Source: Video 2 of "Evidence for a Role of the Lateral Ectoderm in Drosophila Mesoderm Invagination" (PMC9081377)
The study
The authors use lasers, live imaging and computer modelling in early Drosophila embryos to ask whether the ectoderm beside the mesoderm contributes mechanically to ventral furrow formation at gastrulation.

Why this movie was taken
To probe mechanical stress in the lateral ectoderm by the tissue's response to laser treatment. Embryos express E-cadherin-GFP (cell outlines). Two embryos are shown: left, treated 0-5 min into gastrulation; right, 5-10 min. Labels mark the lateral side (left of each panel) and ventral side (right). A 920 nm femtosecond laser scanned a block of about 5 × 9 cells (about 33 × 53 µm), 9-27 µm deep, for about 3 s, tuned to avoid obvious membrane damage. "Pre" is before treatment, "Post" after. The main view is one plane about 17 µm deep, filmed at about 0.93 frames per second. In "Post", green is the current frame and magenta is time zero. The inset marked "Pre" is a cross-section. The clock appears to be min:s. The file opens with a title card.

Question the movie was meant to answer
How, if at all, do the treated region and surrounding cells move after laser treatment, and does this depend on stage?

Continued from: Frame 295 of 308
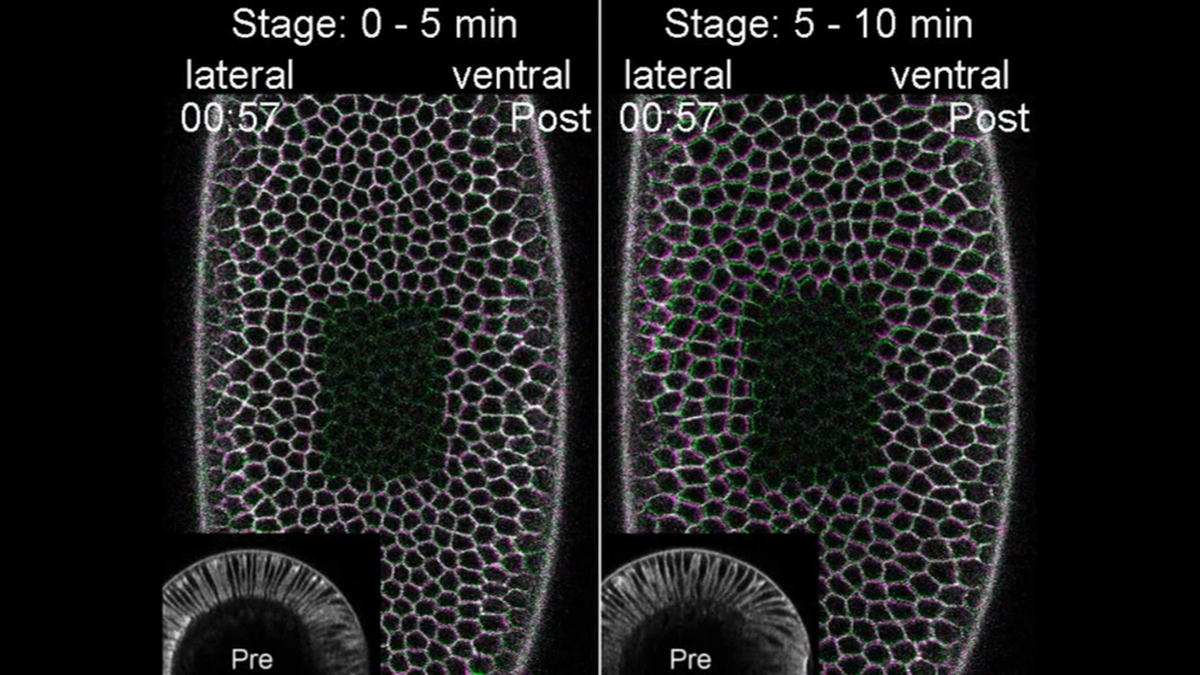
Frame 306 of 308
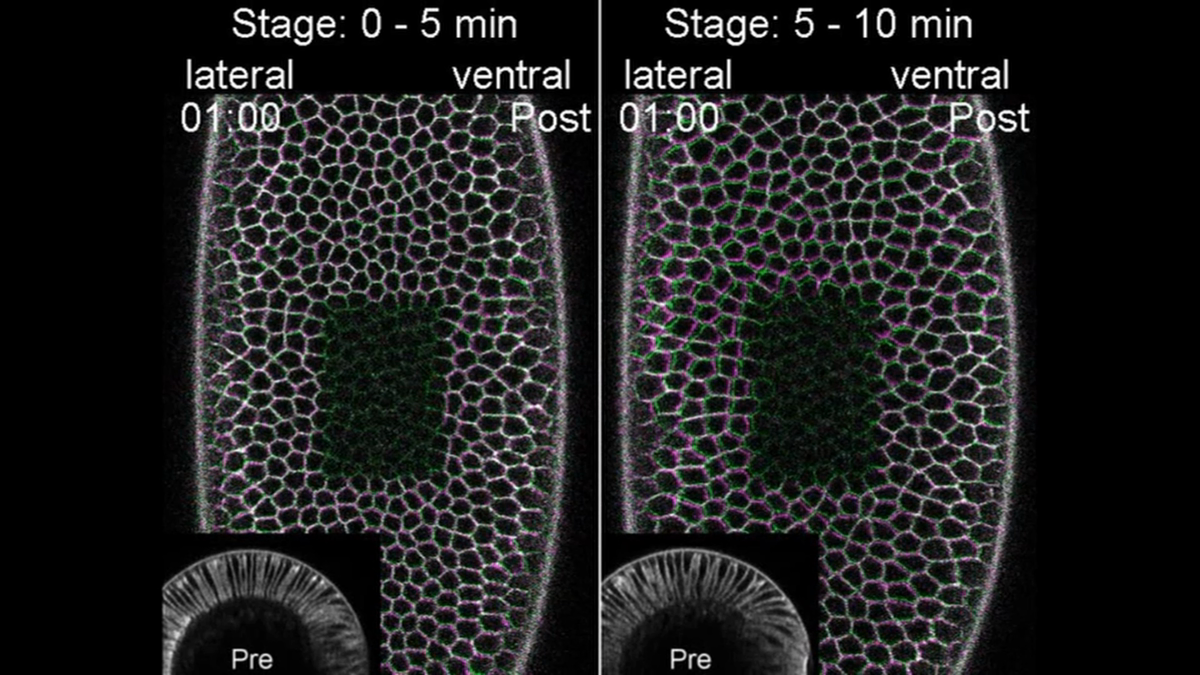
Neither ectoderm visibly changes course in these last 3 s. In the older embryo the lateral columns stay about 1 µm and the ends 0.7-0.9 µm nearer the block than at time zero, with no further step beyond the flicker between images. The younger columns remain within about 0.3 µm of theirs. Both blocks keep their faint E-cadherin-GFP mesh, and the surrounding columns keep their neighbours.

Over the minute, the older sheet closed on its weakened shafts, first in a quick step during the scan and then slowly, most from the lateral side and both ends. The younger sheet opened slightly at its ends and then eased back. That would fit lateral columns becoming compressed by 5-10 min into gastrulation, as the title card proposes, but not yet compressed at the earlier stage. The younger embryo also serves as a partial control: the same laser treatment without closure makes a general wound response a weaker explanation. One embryo per stage cannot establish the stage effect, and untreated embryos would be needed to subtract ventral flow.

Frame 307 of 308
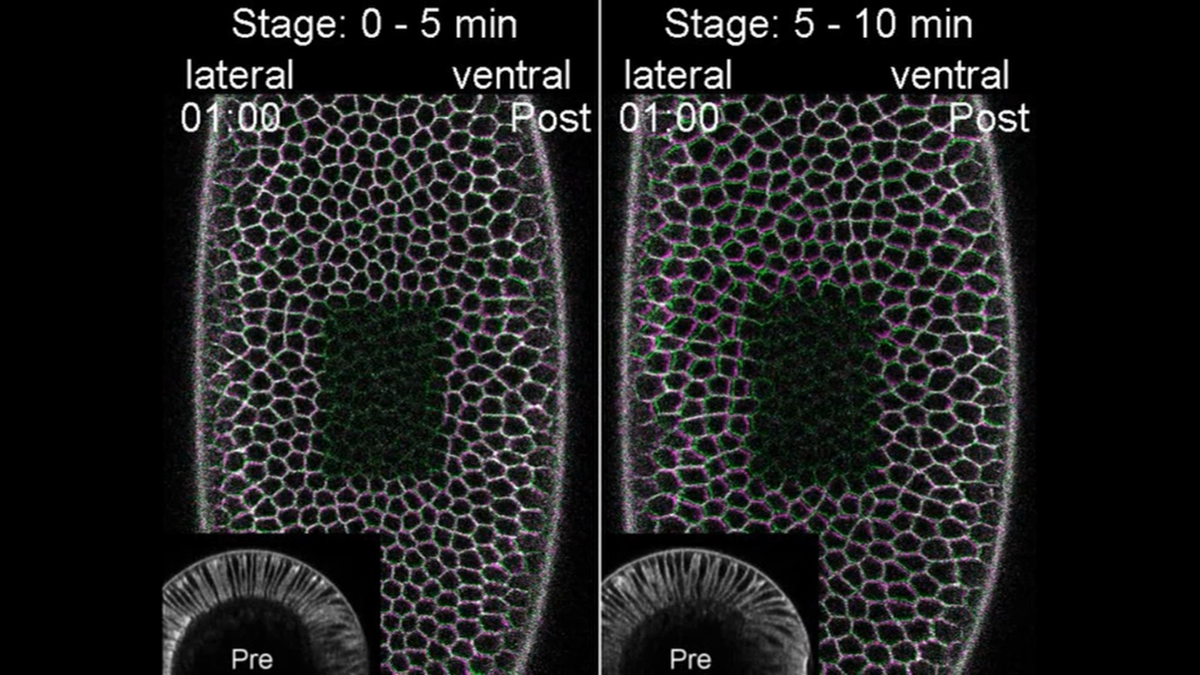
Neither ectoderm visibly changes here, and no biological time seems to have passed: the clock stays at 1:00 and every E-cadherin-GFP outline matches, down to the noise, so this is probably the same image repeated. The stillness is therefore not evidence that the older embryo's columns have stopped creeping or reached a new balance.

The system is left where the last note put it, with small displacements that are more evident in the older sheet, neighbours still in contact, and a faint mesh of outlines in both treated blocks. If the softened shafts are still being squeezed, viscous relaxation could continue beyond this minute. Whether it would level off, as stored compression running out should, or carry on steadily, as ventral drift should, would need a longer recording.

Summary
The lateral ectoderm is a closed sheet of tall columns around the yolk, held together by E-cadherin contacts. Force balance with neighbours hides whether a column is squeezed or stretched, so the laser weakens a block of column shafts to reveal the stress. From 11 s to 2 s before time zero, both sheets stay packed, with no neighbour exchange and no more than about 0.1 µm of drift beside the future block. Treatment falls in an unfilmed gap. Across it, the older embryo's columns step inward on all four sides, by about 0.3 µm from the lateral and ventral sides and 0.1-0.2 µm at the ends; the younger embryo's end columns step outward by 0.2-0.3 µm. The older sheet then creeps inward, reaching about 1 µm laterally and 0.7-0.9 µm at the ends by 1:00, while its ventral side moves in slightly and then returns. The younger sheet opens a little further until about 10-15 s, then eases back. E-cadherin-GFP drops sharply in both blocks and a faint mesh of outlines returns, most simply bleached GFP being replaced in surviving membranes.

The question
The treated region shrinks in the 5-10 min embryo and does not in the 0-5 min one. In the older embryo, closure begins during the scan (frames 104 to 111), comes from all sides and fades with distance (frames 142-257), as expected if compressed neighbours push into weakened shafts against viscous drag. A sheet drifting ventrally would not converge, and wound contraction would not act so early or spare the younger embryo given the same treatment. A companion movie of tissue crowded by dividing cells behaves like the older embryo, with a quick inward step and slow closure. The younger embryo shows no net compression at this depth; its small early opening could be weak tension along the body axis or swelling. Ventral flow probably adds to the older embryo's late lateral movement. With one embryo per stage, the movie supports compression at the later stage but cannot by itself establish the stage dependence.

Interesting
First, cuts through the apical actomyosin of lateral cells in other work recoil quickly outward (PMC4846315), yet here the older columns close inward at about 17 µm depth. The sheet may be tense at its surface and squeezed below. I am fairly sure of the inward movement, less sure of the contrast, as the laser treatments differ. Repeating the treatment at several depths in one stage would test it.

Second, E-cadherin-GFP regains about a fifth of the lost signal within a minute, at a similar pace in both embryos and nearly as much far from the border as closer to it (frames 111 and 307). That favours refilling from above and below the scanned depth. I am fairly sure of the return, less sure of the route; depth-resolved bleaching at gentler power, with a separate membrane marker, would test it.

Third, central columns are about 14% wider in the older embryo before treatment (5.9 against 5.2 µm, frames 97-104). Lateral ectoderm shortens from apex to base during gastrulation even without mesoderm invagination (PMC8896829), and at constant volume shorter columns should widen and push sideways. The cross-sections do not show the older columns to be clearly shorter, so my confidence is low; three-dimensional segmentation of single embryos over time would test it.

